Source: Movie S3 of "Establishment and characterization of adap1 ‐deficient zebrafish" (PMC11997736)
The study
The authors use CRISPR-Cas9 to make two zebrafish lines with frameshift mutations in adap1, a gene expressed in the brain, and examine their development, early movement and adult behaviour.

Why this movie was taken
It is part of a set of three (wild type, uy70 homozygote, uy71 homozygote) recording spontaneous coiling, a slow contraction of the trunk that occurs at about 19 hours postfertilization (hpf), without any touch. This one is captioned as the uy71/uy71 homozygote (7 bp deleted; predicted protein lacks both PH domains) at 19 hpf. The frames carry no genotype label, so identification rests on the caption. One embryo is seen in a single panel, in greyscale under a stereomicroscope; the paper says coiling was analysed with a high-speed camera. There is no fluorescent marker or stain. No clock or scale bar is printed; frame rate, duration and scale are not stated. Many of the 301 frames are repeats (about 113 distinct).

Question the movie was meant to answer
Does this embryo move spontaneously at 19 hpf, and if so, how and how often?

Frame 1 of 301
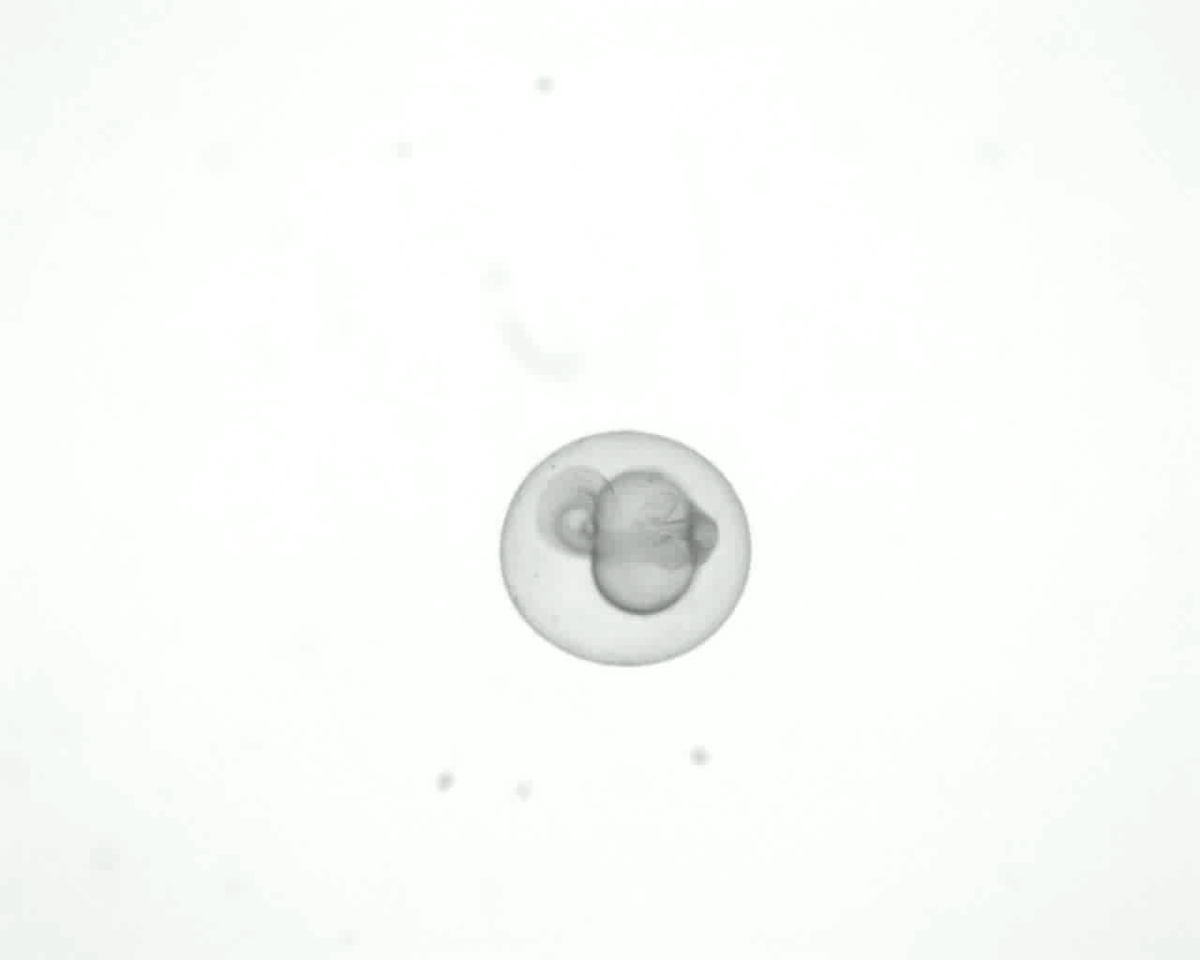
The animal is a zebrafish embryo of about 19 hpf, still inside its chorion, with fluid-filled space around it in which the trunk can bend. The large rounded yolk fills the middle. The body axis crosses it as a denser band, with fine paired lines that probably mark the brain midline and ventricle near the dense wedge at one end, so I read that end as the head. The paler, rounded lobe at the opposite side of the yolk is probably the posterior trunk and tail, curled and seen partly end-on.

In other work, coiling at this age is driven by the spinal cord: pacemaker-like interneurons and motoneurons, coupled by gap junctions, depolarise together on one side and contract that side's axial muscle. The rhythm needs neither touch nor the hindbrain. Adap1 is an Arf GTPase-activating protein whose PH domains bind phosphoinositides; the predicted uy71 product lacks both. The movie therefore asks whether the first motor circuit and its muscle still work without intact Adap1.

The axis, yolk and tail lobe look grossly formed, though this view cannot exclude subtle defects. The curled tail may be its resting posture or a contraction under way; one still frame cannot separate these, so this is the reference position for later movement.

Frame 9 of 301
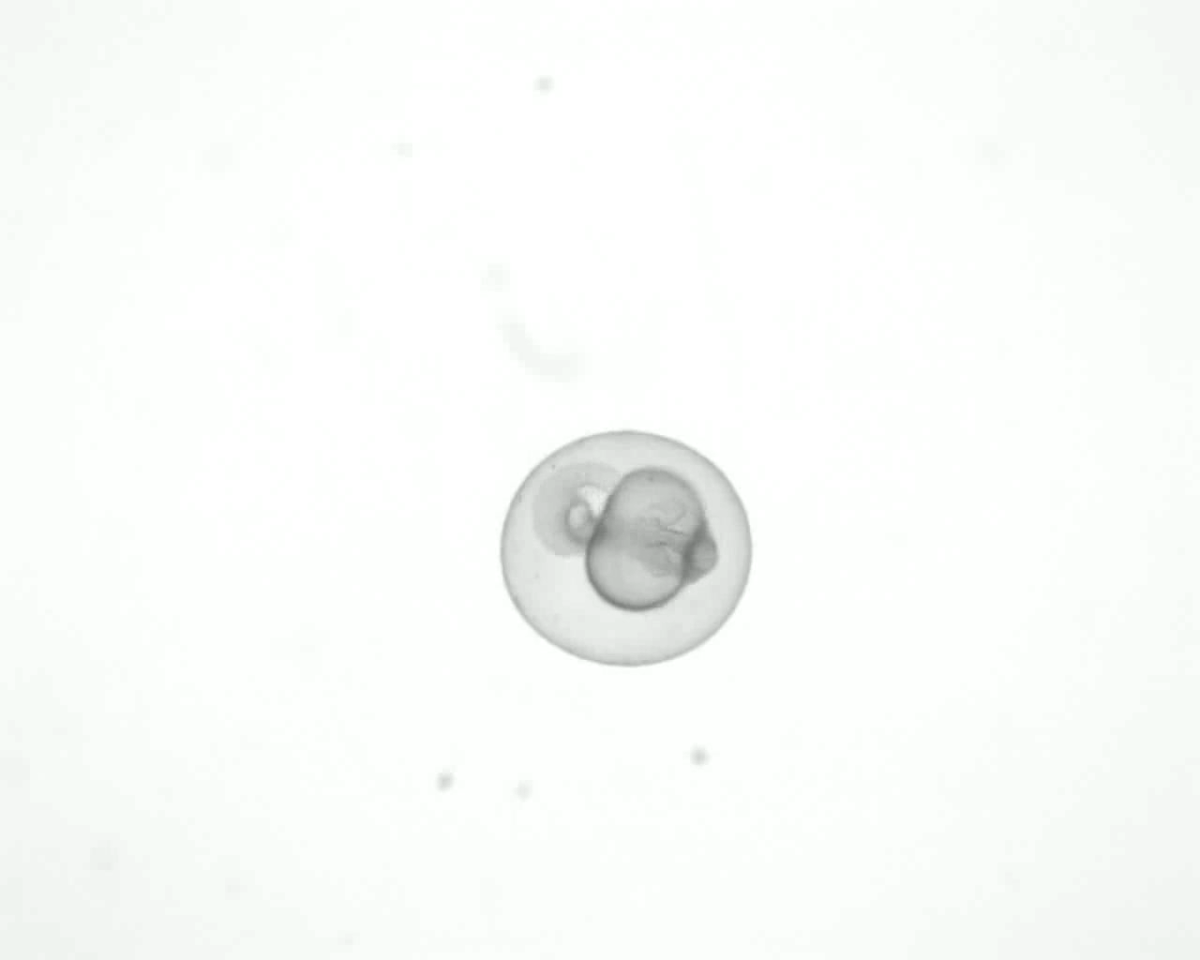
The embryo is moving under its own power: the trunk changes its bend, swinging head and yolk one way while the tail lobe shifts relative to them. The midline lines and the head wedge tilt together, slightly at first and then steadily. A clear gap opens between yolk and tail lobe, so this is not just passive rolling of a rigid embryo. The chorion stays in place, which argues against a jolt or current.

The axial muscle on one side has probably shortened, driven by a burst in that side's spinal motoneurons. Because the embryo floats free in its fluid, bending the tail would turn the heavy head and yolk the opposite way. The smooth progression fits a slow coil, but this could also be relaxation from an earlier one; a return to the starting posture would help decide. Which side contracted is not clear in this view. Either way, this captioned uy71 homozygote can move its trunk with no touch visible.

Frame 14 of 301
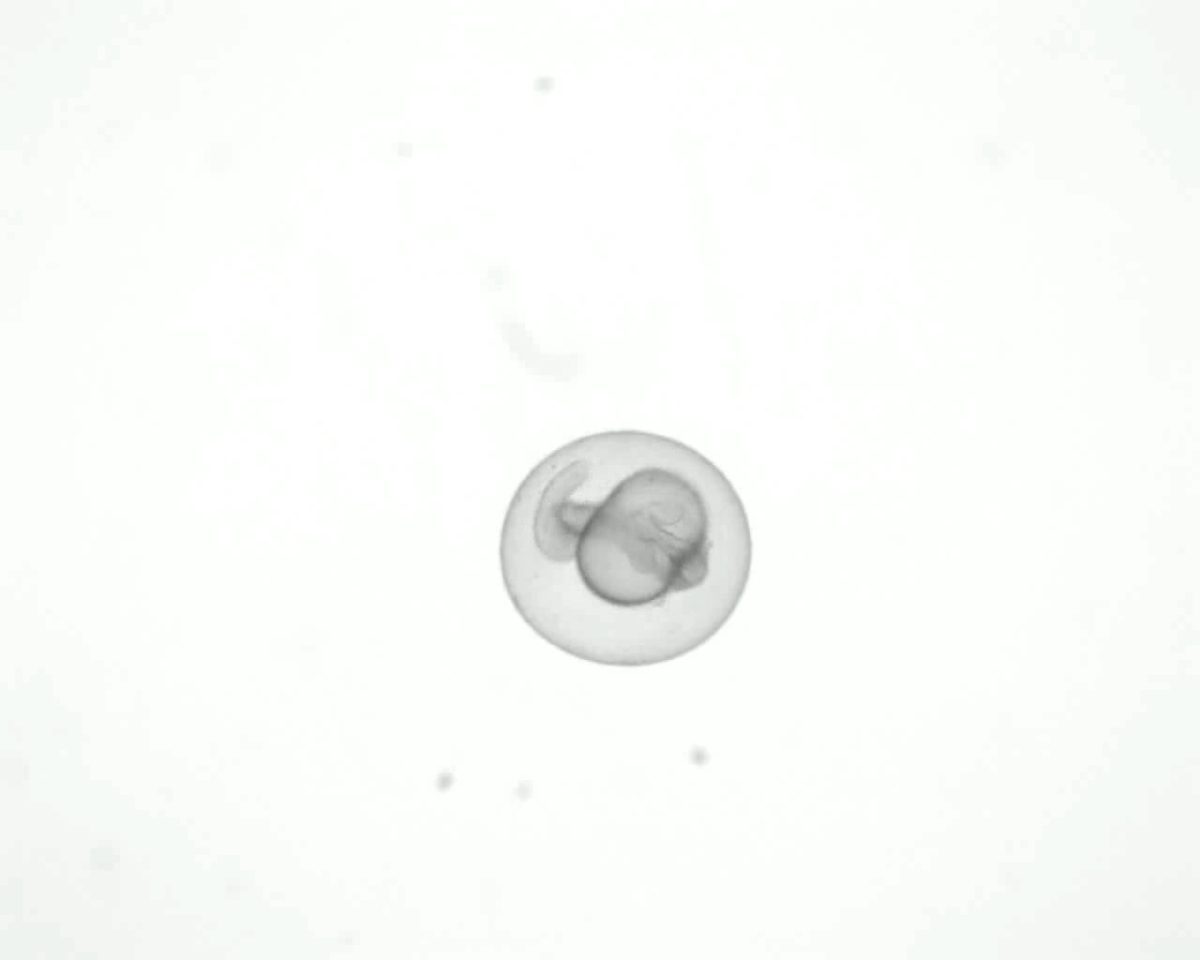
The embryo carries the same movement further, and the tail now changes shape. The closed curl of tail beside the yolk opens into a hook with a free tip, and the trunk shows as a short stalk between yolk and tail. This supports reading the pale lobe as the tail. Head and yolk turn about another 15° the same way, and the head's outline changes as its midline tilts, so the body is probably also rolling about its long axis. The motion is fastest at about frames 10-11 and then slows without stopping.

Two explanations remain: axial muscle on one side is still shortening and bending the tail, or an earlier coil is relaxing as motoneuron firing stops and elastic tissue recoils. The rapid start from near stillness favours contraction. Rolling could also make the tail look narrower and more open than it is. The posture has not returned to the starting one, so a full coil cycle is not yet shown.

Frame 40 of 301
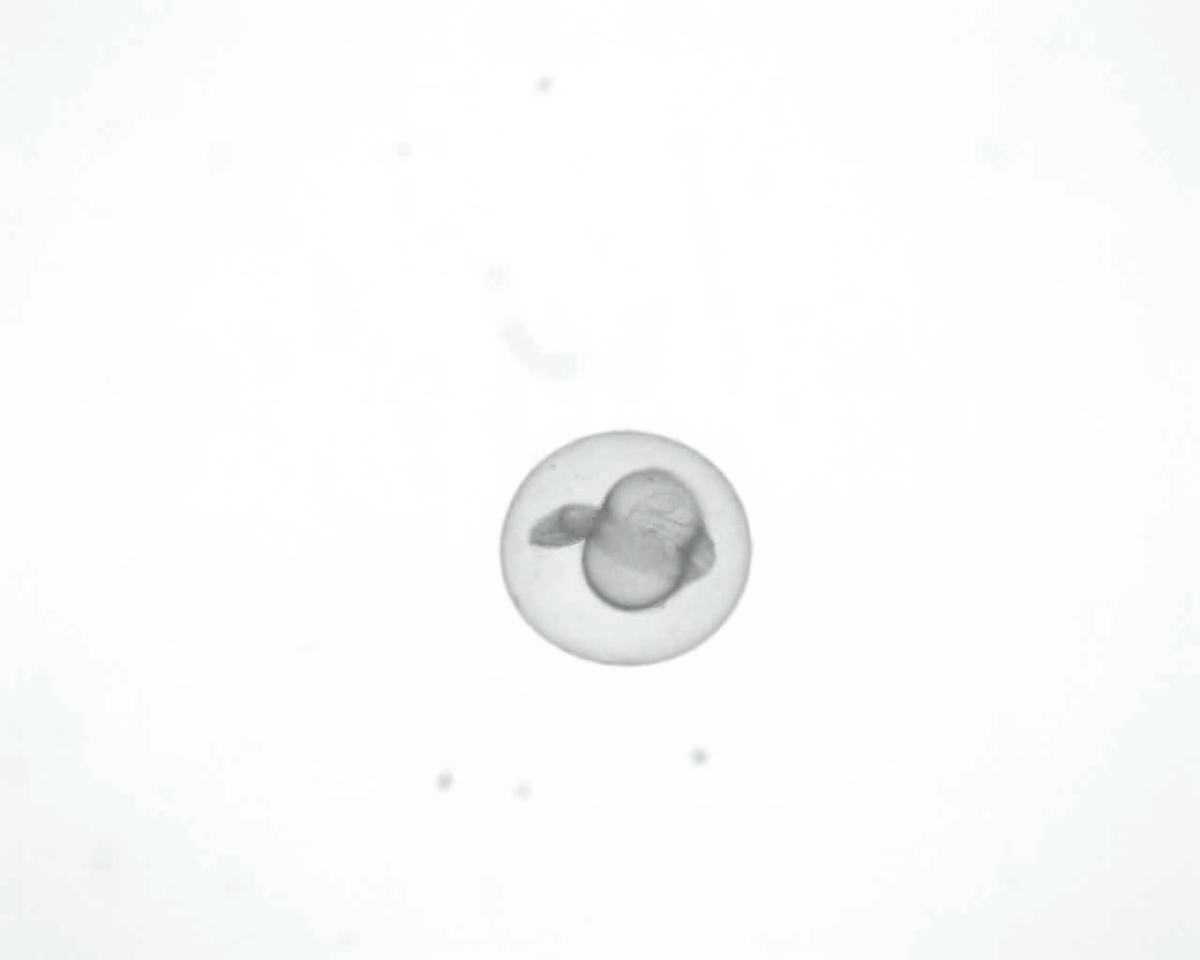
The embryo eases out of its first movement and then begins a second one in the opposite direction. The tail first folds from a broad, pale hook into a dense, angled spindle, while head and yolk drift back by only about 4°, and by frames 26-34 the body is nearly still. This slow return is probably relaxation, with motoneuron firing ended and axial muscle lengthening against fluid. From about frame 36 the tail swings outward, away from the yolk flank, while head and yolk turn about 11° the other way. A rigid body could not do this. The tail looks denser probably because it is turning edge-on and folding over the trunk, so light crosses more tissue; its real length need not change.

A fast movement that starts after near stillness, and reverses the first, is best counted as a second event. It fits a new motoneuron burst, perhaps on the opposite side of the body, although release of bend stored in the trunk would look similar. The swing is still under way at frame 40.

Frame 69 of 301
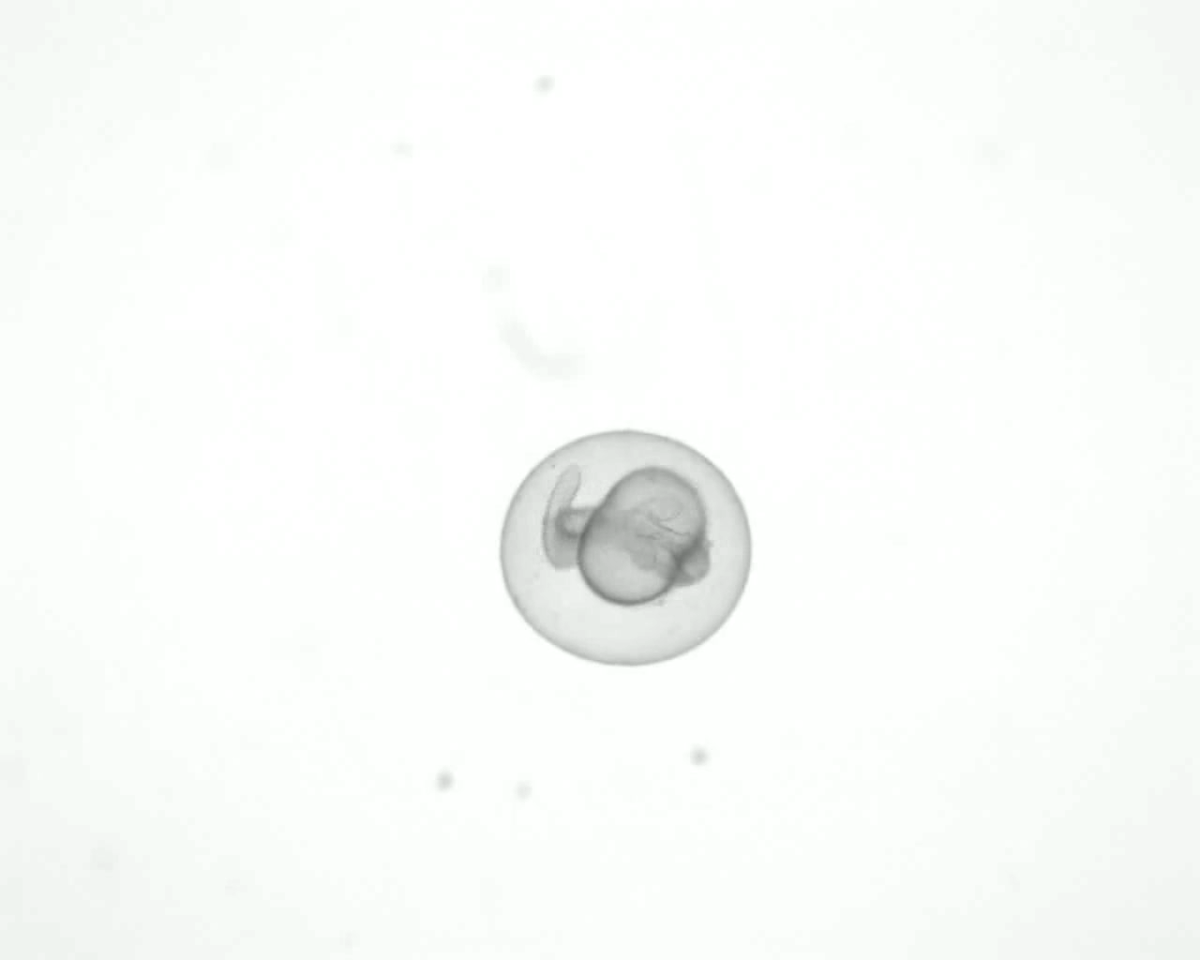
The embryo finishes its outward swing, eases back, and then makes a third, quicker movement the other way. The tail spindle first swings through the body line and about 20° past it by frame 48, while head and yolk turn about 18° the opposite way, so both ends tip toward the same flank. Going past straight favours active contraction of axial muscle on that flank over release of stored bend. The bend then eases partly back over the next ten or so frames, as relaxing muscle would allow.

From about frame 61 the tail opens abruptly into a hook bent back toward the yolk, its free tip swings outward, and head and yolk turn back by about 20°, as the body counter-rotates and probably rolls. The tail now looks long and pale, supporting the idea that the spindle was a tail seen folded or edge-on. A slow phase followed by a fast swing in the opposite direction probably means a fresh motoneuron burst on the other side, though recoil from a held coil remains possible. In other work, early coils are one-sided trunk contractions [PMC4179717]; which anatomical side contracts here is hidden by the roll.

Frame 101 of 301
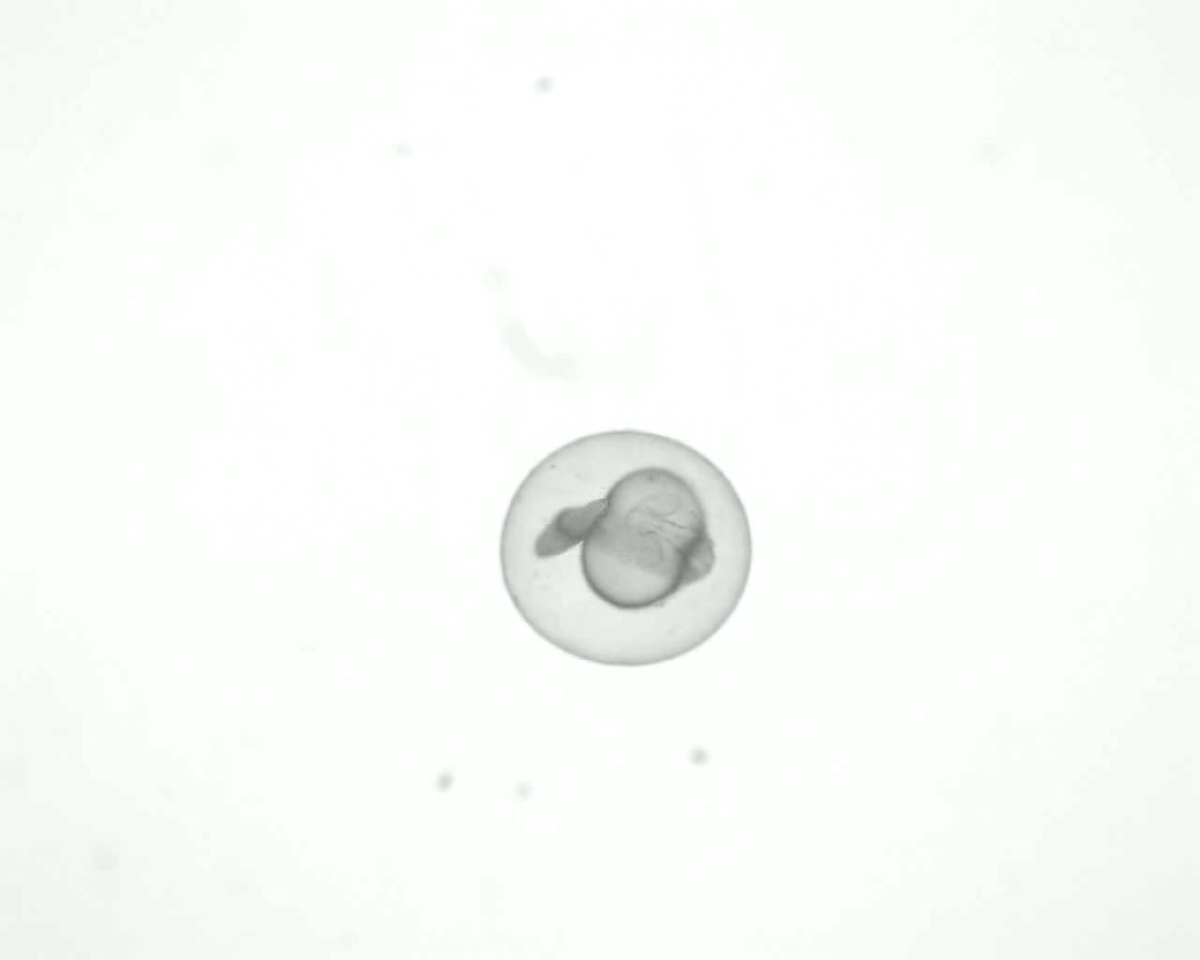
The embryo slowly eases out of its last swing, most simply because motoneuron firing on one side has ended and the axial muscle is relaxing, letting the elastic trunk recoil a little. The tail's long, pale free tip shortens step by step and passes behind or over the trunk, until the tail is a dense, angled spindle. Head and yolk turn back by only about 4° over thirty frames, so the body stays well bent toward the hook side. The return is gradual, whereas the opening was abrupt, which fits a coil: quick active shortening, then slower relaxation.

This repeats the slow folding seen between frames 14 and 34 and supports reading that, too, as relaxation. The trunk does not regain the near-straight posture it held before the hook, so this is only a partial return and not a complete out-and-back cycle. A weak contraction that still holds the bend could look the same, and foreshortening may account for much of the tip's shortening. A faster outward movement is only just starting at the end.

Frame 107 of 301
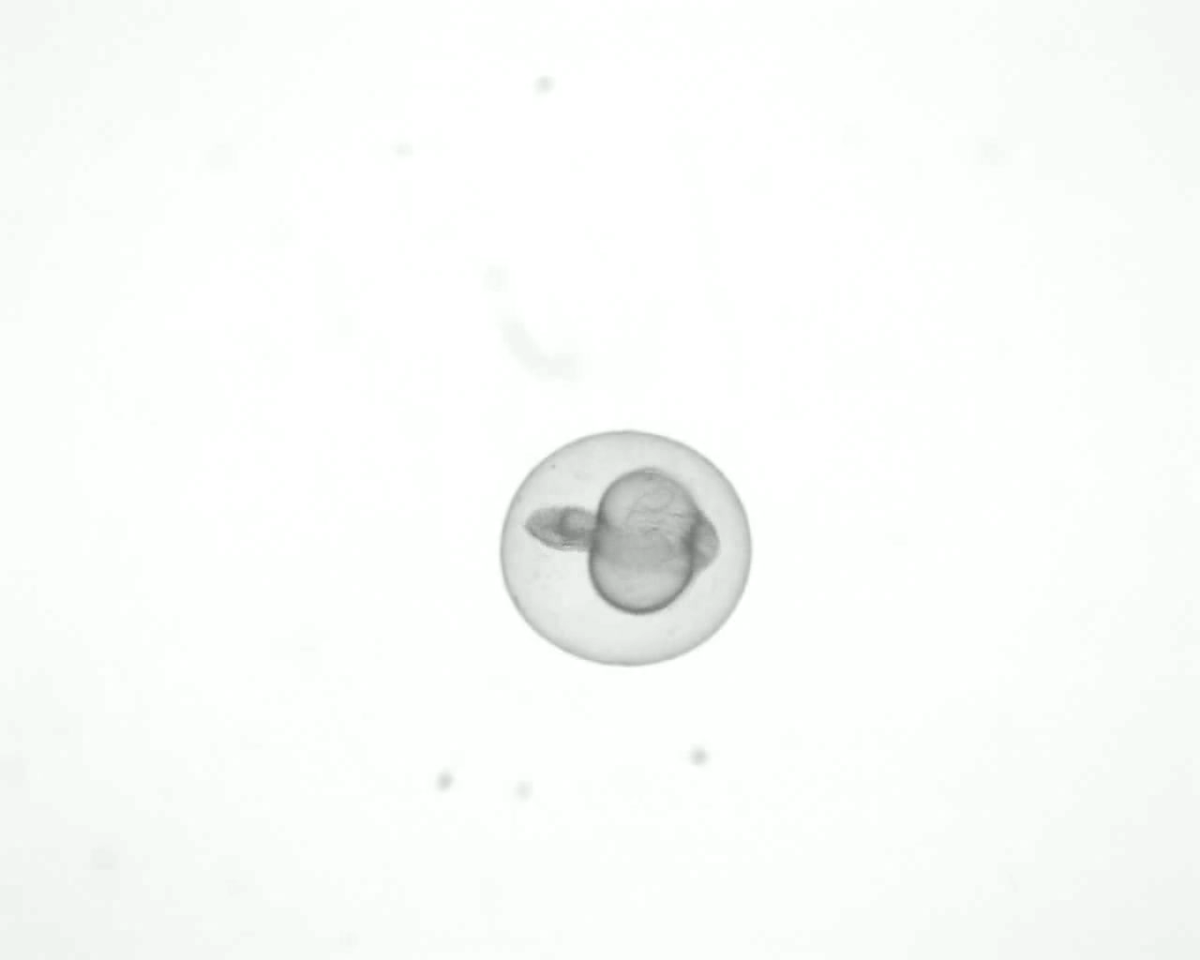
The embryo is straightening its trunk: the tail swings one way while head and yolk turn the other, so the angle between them closes until tail, trunk and head lie nearly in line. Opposite rotations of this kind need a change of bend within the body, since passive rolling would carry both parts together. The tail also becomes paler, with more symmetrical edges and an inner outline, so it is probably turning or unfolding, and light crosses less tissue.

The movement starts abruptly at about frame 100, after a long near-still phase, and then runs steadily in one direction without a pause. It begins about 64 frames after the outward swing that started near frame 36. It may be release of bend stored from the previous coil, or the opposite side's motoneurons may have begun to fire, pulling the tail through the midline. The sudden start from near stillness slightly favours the second; a swing past straight would favour it further.

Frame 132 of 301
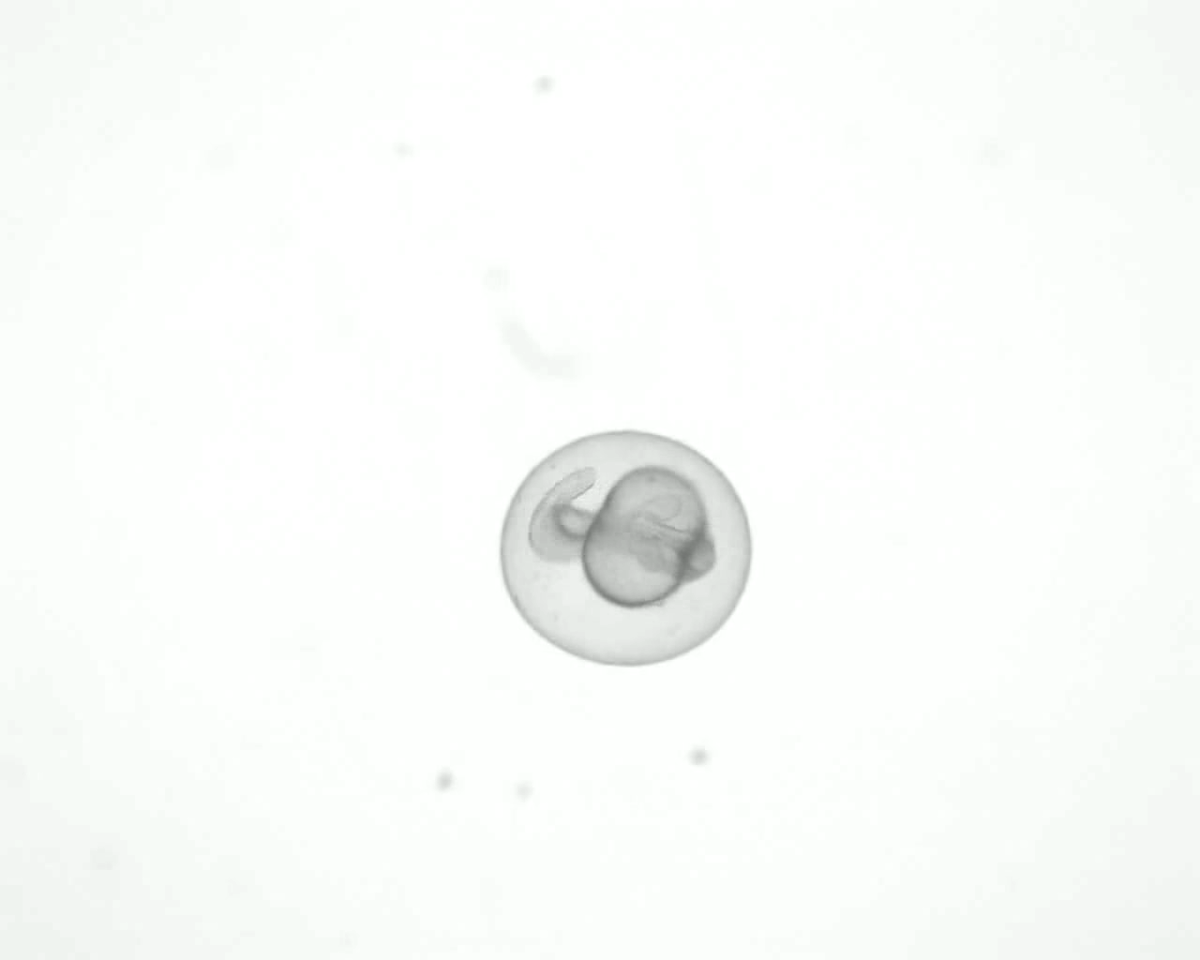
The embryo finishes one movement, eases back, then starts another in the opposite direction: probably a fresh burst in one side's motoneurons contracting that side's axial muscle. The tail first swings well past the body line, to about 35° beyond it by frame 112, while the head tips toward the same flank, so the trunk forms a shallow C. This overshoot favours active contraction on that flank over recoil, though rolling could exaggerate it. Tail and head then drift slowly back by about 7-13° up to frame 126, as relaxing muscle would allow. From about frame 127 the tail broadens and opens quickly into a hook whose thin, pale tip bends back toward the yolk, while head and midline turn back about 20° and the body probably rolls.

This is the second time a slowly easing spindle has given way abruptly to a hook, so the spindle is probably a partly relaxed posture between coils, with the tail folded under the trunk. Two fast movements in opposite directions, each followed by a slow partial return, fit bursts that alternate between the two sides. A held coil springing open remains possible, and the contracting side is unclear.

